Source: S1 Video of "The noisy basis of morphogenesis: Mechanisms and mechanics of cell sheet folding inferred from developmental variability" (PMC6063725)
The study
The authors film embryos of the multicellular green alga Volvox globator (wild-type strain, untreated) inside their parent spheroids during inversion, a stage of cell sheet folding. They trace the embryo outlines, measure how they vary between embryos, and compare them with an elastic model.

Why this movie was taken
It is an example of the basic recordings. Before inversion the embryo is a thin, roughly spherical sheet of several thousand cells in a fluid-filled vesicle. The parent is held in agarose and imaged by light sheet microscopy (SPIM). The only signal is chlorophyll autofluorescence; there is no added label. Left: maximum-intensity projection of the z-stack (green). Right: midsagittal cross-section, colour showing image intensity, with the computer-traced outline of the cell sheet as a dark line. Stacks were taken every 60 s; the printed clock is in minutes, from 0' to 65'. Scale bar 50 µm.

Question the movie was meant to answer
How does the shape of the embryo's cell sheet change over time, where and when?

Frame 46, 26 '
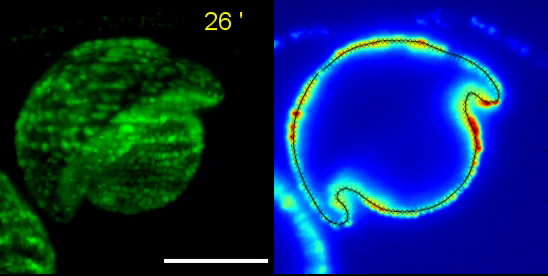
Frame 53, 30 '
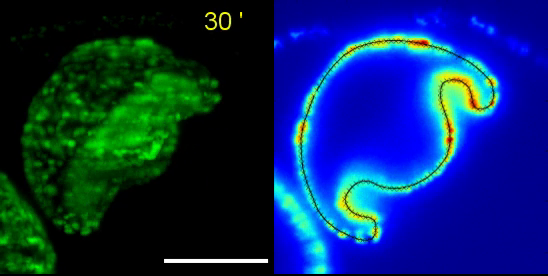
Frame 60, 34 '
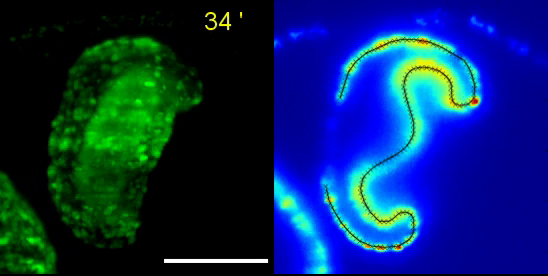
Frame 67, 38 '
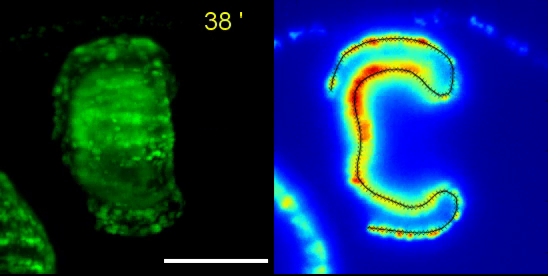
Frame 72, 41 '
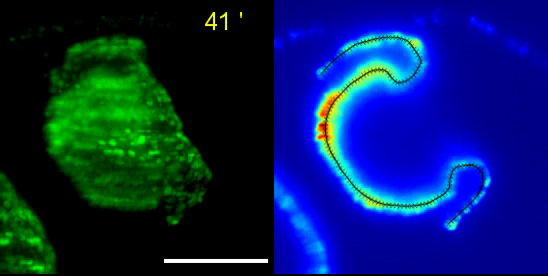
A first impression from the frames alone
The embryo turns steadily in one sense, by well over 90°, only while it is changing shape. Seen: from 0' to about 25' the embryo hardly turns. The axis through the hinge and later the cup mouth then swings in one sense through the deep-fold, C-shaped, cup and flask stages, by about 140° by 49', and probably continues to 55'. The neighbouring embryo stays still, so neither the parent nor the sample turned. Inference: at low Reynolds number an asymmetric, non-reciprocal shape change can rotate a body without flagella. Alternatives are rolling or pushing against the vesicle wall or neighbour (one lip lies close to the neighbour just before turning starts), a shift of the heavy side under gravity, or early flagellar activity. The background does not mention rotation, and it makes one fixed section unreliable as a midline.

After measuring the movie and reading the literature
Embryo turns over while turning inside out
In the one Volvox embryo filmed here, the whole cell sheet swung round by about 145° inside a motionless parent while it turned itself inside out, slowly at first and faster around the time its front pole opened; the cause was not tested, with early flagellar beating and one held lip the leading candidates.

Not testable here: the cause, and repetition. The movie shows one embryo, no flagella and no vesicle wall; the second movie cannot show rotation.

Seen, in 1 of 1 embryo: it turns over while turning inside out. The neighbouring embryo shifts under 1 µm and keeps its speckle pattern. Until about 25 min the target is equally still, with the fold bisector near -53°. The axis then moves in one sense in 18 of 18 one-minute steps from 31 to 49 min, reaching +92°, about 145° in all. The rate is 3.5°/min at first and then 6.6 and 8.2 after the anterior opening appears. The projection shows the same swing.

Is it only a travelling fold? The arclength-matched sheet has net angular displacement in 16 of 16 steps. Over 34-49 min this is 110°, against 118° for the axis. Holding the mouth fixed leaves -7.7°, and an imposed 118° is recovered exactly. Individual cells could not be followed, so this remains indirect.

The first reader's cause, free rotation through asymmetric shape change, is weak: with simple local drag a torque-free sheet would show no such net displacement. That points to beating flagella or contact, within a two-dimensional approximation.

The literature offers both. In this species flagella grow throughout inversion and beat just after it, when juveniles slowly rotate; bridges from the anterior pole to the parent break as the opening forms. The speed-up coincides with the opening, but 15-25° of turning precedes it, and the turn is perpendicular to the normal swimming spin. Both count against a simple flagellar account.

The upper lip stays within about 21 µm while the lower travels 191 µm. If the upper lip is held, peeling alone would turn the body in the sense seen. Yet no tether or wall is visible, and the bridges are reported to break. Peeling against a turning body could also leave that lip still by coincidence.

That turning occurs only during shape change is not shown; the post-closure test had no power.

The source paper shows this embryo in Fig 3 without comment. Its Methods say embryos do not rotate much before the flagella grow, and alignment removes rotation. The nearest paper, PMC3324393, reports rotation just after inversion. What is left as new is an earlier, measured turn and a nearly stationary lip, in one embryo. Axis angles of the other ten traced inversions before alignment, and flagella-less embryos, would decide the cause.

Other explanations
1. One lip held or dragged (residual bridge or the unseen vesicle wall), so peeling turns the body (about 35%). FOR: upper lip confined to about 21 µm against 191 µm for the lower; top edge steady for 46 min. In the mouth-fixed frame both flaps unroll, the upper clockwise and the lower counter-clockwise, so holding the upper one turns the body counter-clockwise, as seen. By eye, in S2 and Fig 10 part of the phialopore rim also stays near its start while other rim cells travel far, but this is a tilted view and was not measured. AGAINST: no tether or wall seen; the 2011 paper says bridges break at opening; an upper lip peeling one way on a body turning the other way would look still by coincidence.
2. Free-body rotation from asymmetric shape change, the first reader's inference (about 12%). FOR: turn and deformation overlap; the lower flap leads in the lab frame. AGAINST: with equal local drag, zero torque requires zero net angular displacement; it is 110-127°, and shape change alone contributes about -8° in the mouth frame. Caveats: 2D, no long-range hydrodynamics, arclength taken as material.
3. Gravity righting (about 8%). FOR: passes through mouth-up. AGAINST: gravity direction unknown; continues to 108° at 51 min.
4. Rolling on the neighbour (about 3%): a small gap is visible.
5. Drift or sectioning artefact: excluded for the bulk of the turn; extra out-of-plane rotation not excluded.

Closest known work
Nearest: PMC3324393 (opened), V. globator inversion. Same: flagella grow through inversion, beat by just after it, and juveniles slowly rotate within the parent; the anterior tether breaks as the phialopore opens. Differs: rotation is stated for after inversion, with no angle or time course. What is left as new: a measured ~145° in-plane turn during the open cup stages, and the nearly stationary upper lip, in one embryo.
PMC5062935 (opened): Pleodorina juveniles rotate in their vesicles after inversion because of exposed flagella; cites flagella-less V. carteri mutants that still invert. Differs: other species, after inversion.
PMC6063725 (source, opened): Methods remark above.
PMC4685841 (opened): passages found concern rotation of sheet elements, not the embryo.
PMC5103382, PMC5070036: seen in searches only, not opened.

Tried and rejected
Texture correlation along the sheet at 38-51 min: scattered lags, r 0.36-0.58; near zero lag in only some steps. Polar unrolling works before 25 min but is noisy later; many lags at 36-49 min are +4 to +15° (same sense as the turn) but some are negative, and rim shape contributes. MIP rotation search late: returns near-zero rotation even at 46-48 min, when the turn is visible, so its post-closure null is uninformative. Tether at high gain: none seen; the small dots at upper left stay fixed throughout.

